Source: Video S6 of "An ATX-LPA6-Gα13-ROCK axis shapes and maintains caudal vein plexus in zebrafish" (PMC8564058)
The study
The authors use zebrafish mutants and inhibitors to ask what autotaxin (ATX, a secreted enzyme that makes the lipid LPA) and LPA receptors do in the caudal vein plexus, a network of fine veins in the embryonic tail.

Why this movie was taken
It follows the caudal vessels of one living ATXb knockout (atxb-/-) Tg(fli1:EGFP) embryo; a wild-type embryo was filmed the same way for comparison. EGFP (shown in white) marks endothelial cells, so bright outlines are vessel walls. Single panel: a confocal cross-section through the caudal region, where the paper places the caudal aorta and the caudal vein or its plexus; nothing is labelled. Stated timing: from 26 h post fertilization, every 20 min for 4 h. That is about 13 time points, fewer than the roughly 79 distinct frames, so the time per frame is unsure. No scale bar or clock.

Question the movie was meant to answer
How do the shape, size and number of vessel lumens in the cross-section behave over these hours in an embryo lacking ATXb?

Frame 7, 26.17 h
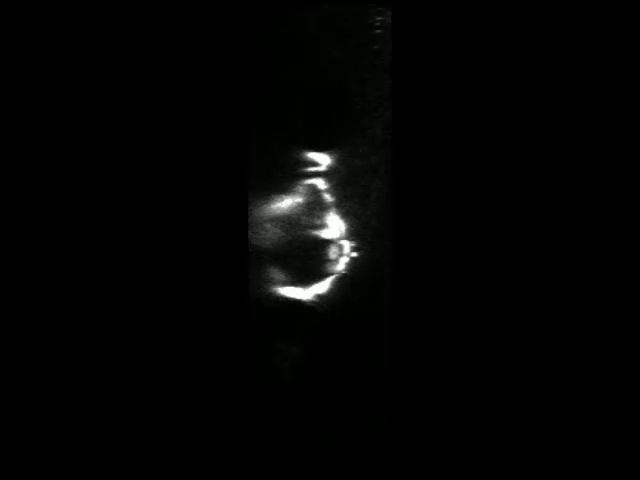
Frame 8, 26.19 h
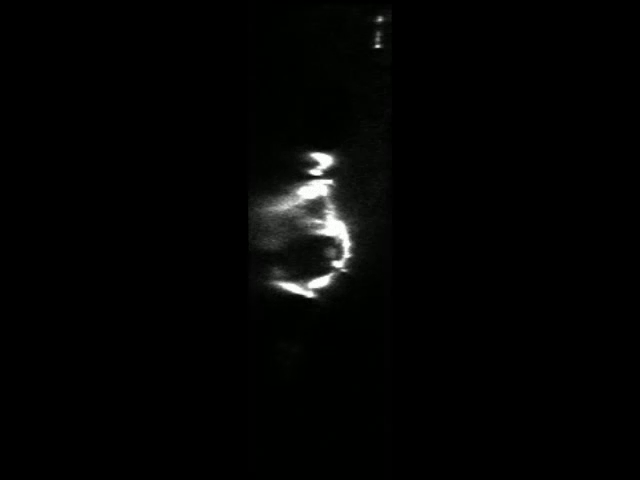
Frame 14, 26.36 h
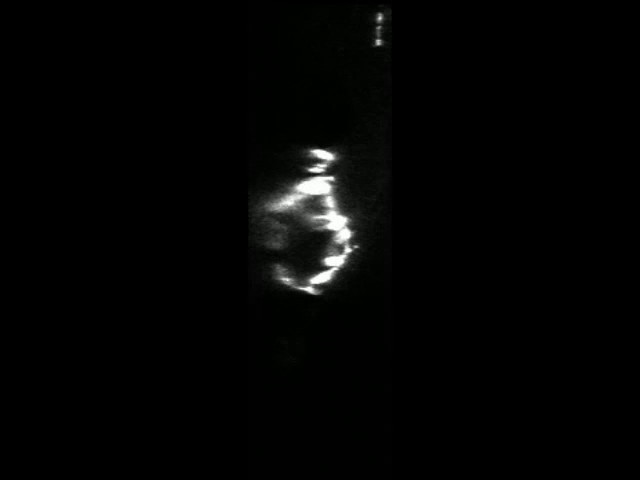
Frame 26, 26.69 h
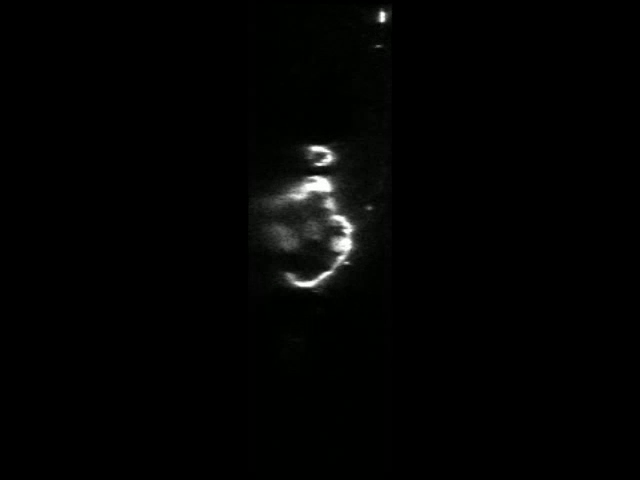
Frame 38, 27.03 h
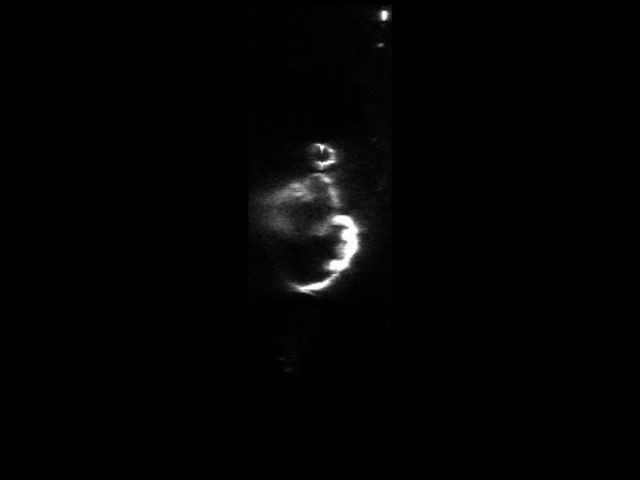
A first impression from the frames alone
A ventral protrusion from the venous floor keeps reappearing for about six acquisitions, then is lost: a candidate abortive plexus sprout. Seen: the outer floor mass ends in a ventral tip (26.19 h), the tip forks (26.36 h), and the floor becomes Y-shaped with a drawn-out spur (26.56 h). At 26.69 h the spur is gone, but a detached faint streak lies just beneath the floor close to where it had been. A forked tip is back at 27.03-27.14 h and only a trace remains by 27.25 h. The notes treated these as separate transient events; their shared position suggests one unstable protrusion, or repeated attempts at one site. Known: plexus formation normally starts with ventral venous sprouting. Inference: the vein may begin a sprout that fails to stabilise without ATXb. Overlapping cell edges entering the section are an alternative.

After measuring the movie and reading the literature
Brief spur under a mutant fish tail vein
In one optical slice through the tail vein of a fish embryo lacking autotaxin b, a small spur grows beneath the vessel floor over three time points and then disappears, which is what a single slice position usually shows for ventral protrusions in both the mutant and the normal side-view movie, so it is not evidence of a failed sprout.

What cannot be settled comes first. Deciding whether the spur retracted or left the optical section needs the neighbouring sections, which are not published. Deciding whether ATXb matters needs several mutants and siblings; here there is one embryo per movie.

The caudal vein plexus forms partly by sprouts growing ventrally from the floor of the primitive vein. The reader proposed that without ATXb one sprout starts, reappears and is lost. The spur is real: in 3 consecutive of 25 distinct images a branch leaves the floor and lengthens from about 4 to 8 pixels, against at most 2.9 pixels in the 17 later images from frame 46. A dim detached streak follows, then nothing visible. The claimed return is a dim shoulder within the later range. That is one episode and no clear reappearance.

Is such an episode unusual? I treated single columns of the lateral movies as virtual sections. Completed appearances of a ventral protrusion lasted three acquisitions or fewer in 97 of 97 mutant and 129 of 133 wild-type cases at fixed position, and in 64 of 67 and 72 of 89 when following the tissue. Columns overlap, so these are descriptions, not statistics. A brief spur in one section is thus what either embryo usually gives. In the wild-type section movie, detached profiles also brighten and fade before a ventral vessel profile appears.

Several results restrain me. I first thought the section had slid along the tail, which moves about 92 pixels in both lateral movies. But when the spur is lost the aorta and vein roof are the most alike of all 24 steps (0.970); the large change (0.801) comes two steps later, and no intersegmental vessel crosses the plane. Retraction in place is therefore at least as likely. Also, long tissue-tracked appearances are rarer in the mutant (3 of 67 against 17 of 89), and a lost mutant protrusion leaves a neighbour hardly above chance (38 of 67 against 0.51), unlike wild type (67 of 89 against 0.60). These lean weakly towards less stable mutant protrusions.

Against a general failure, the mutant lateral movie keeps branching sprouts that form a mesh behind its smooth front part. Fig. 2C shows ventral profiles maturing by 29 hpf, and its legend says sprouting persists at lower frequency. Highly dynamic filopodia with transient contacts are described in the normal plexus (PMC10706262).

Verdict: a real brief spur, most likely ordinary protrusion behaviour; the ATXb-specific cause is untested here, and low in interest.

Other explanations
1. Abortive sprout specific to loss of ATXb: about 12%. For: following the tissue, longer appearances (over 3 acquisitions) are 17 of 89 in wild type but 3 of 67 in the mutant; after a loss a protrusion remains within 12 px in 67 of 89 wild-type cases (chance 0.60) but 38 of 67 mutant cases (chance 0.51). Short-lived events by another count are 10 of 24 (mutant) and 6 of 16 (wild type). These lean towards less stable mutant protrusions. Against: one embryo per genotype, overlapping columns, imperfect registration and different anatomy (wild-type sprouts are longer and earlier); mutant S5 and Fig. 2C keep ventral sprouts.
2. Overlapping cell edges entering the section, with no protrusion: about 5%. For: the wall is built of bright cell bodies and is saturated. Against: the spur stands clear of the floor at frame 22.
3. Compression or blur only: about 3%. Unlikely for the spur (three independent images, bright); plausible for the frame 40 'fork'.

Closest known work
Nearest: PMC10706262 (opened, passages): wild-type caudal vein plexus time-lapse; endothelial cells form highly dynamic filopodia that make transient contacts. Same: short-lived protrusions are normal. Differs: no ATX mutant, later stage (from 30 hpf), other imaging.
PMC8564058 (source, opened, passages and Figs 1, 2, S5): same genotype and vessel; fewer but present sprouts; no lifetimes.
PMC7518251 (opened, passages): bcar1 mutants form fewer filopodia-like protrusions and extend less ventrally. Different gene; number, not stability.
PMC6026200 (opened, passages): sprouting then intussusception. Background.
PMC8175082 (search result only, not opened): abortive intussusception, about pillars.
Left as new: only one unreported three-acquisition spur in one mutant embryo.

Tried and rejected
Rejected: my first account, that the section slid off a persisting sprout; the loss step has the most alike aorta/roof of 24 steps, and after loss a mutant protrusion is nearby hardly above chance (38 of 67 against 0.51). Rejected measures: morphological opening and an unrestricted cubic floor fit. The far-left part of the S5 kymograph is contaminated by background objects, so x>=120 or x>=140 was used. Intersegmental vessels as a ruler for drift in S6: none visible. Searches on LPA and sprout retraction: no closer match.

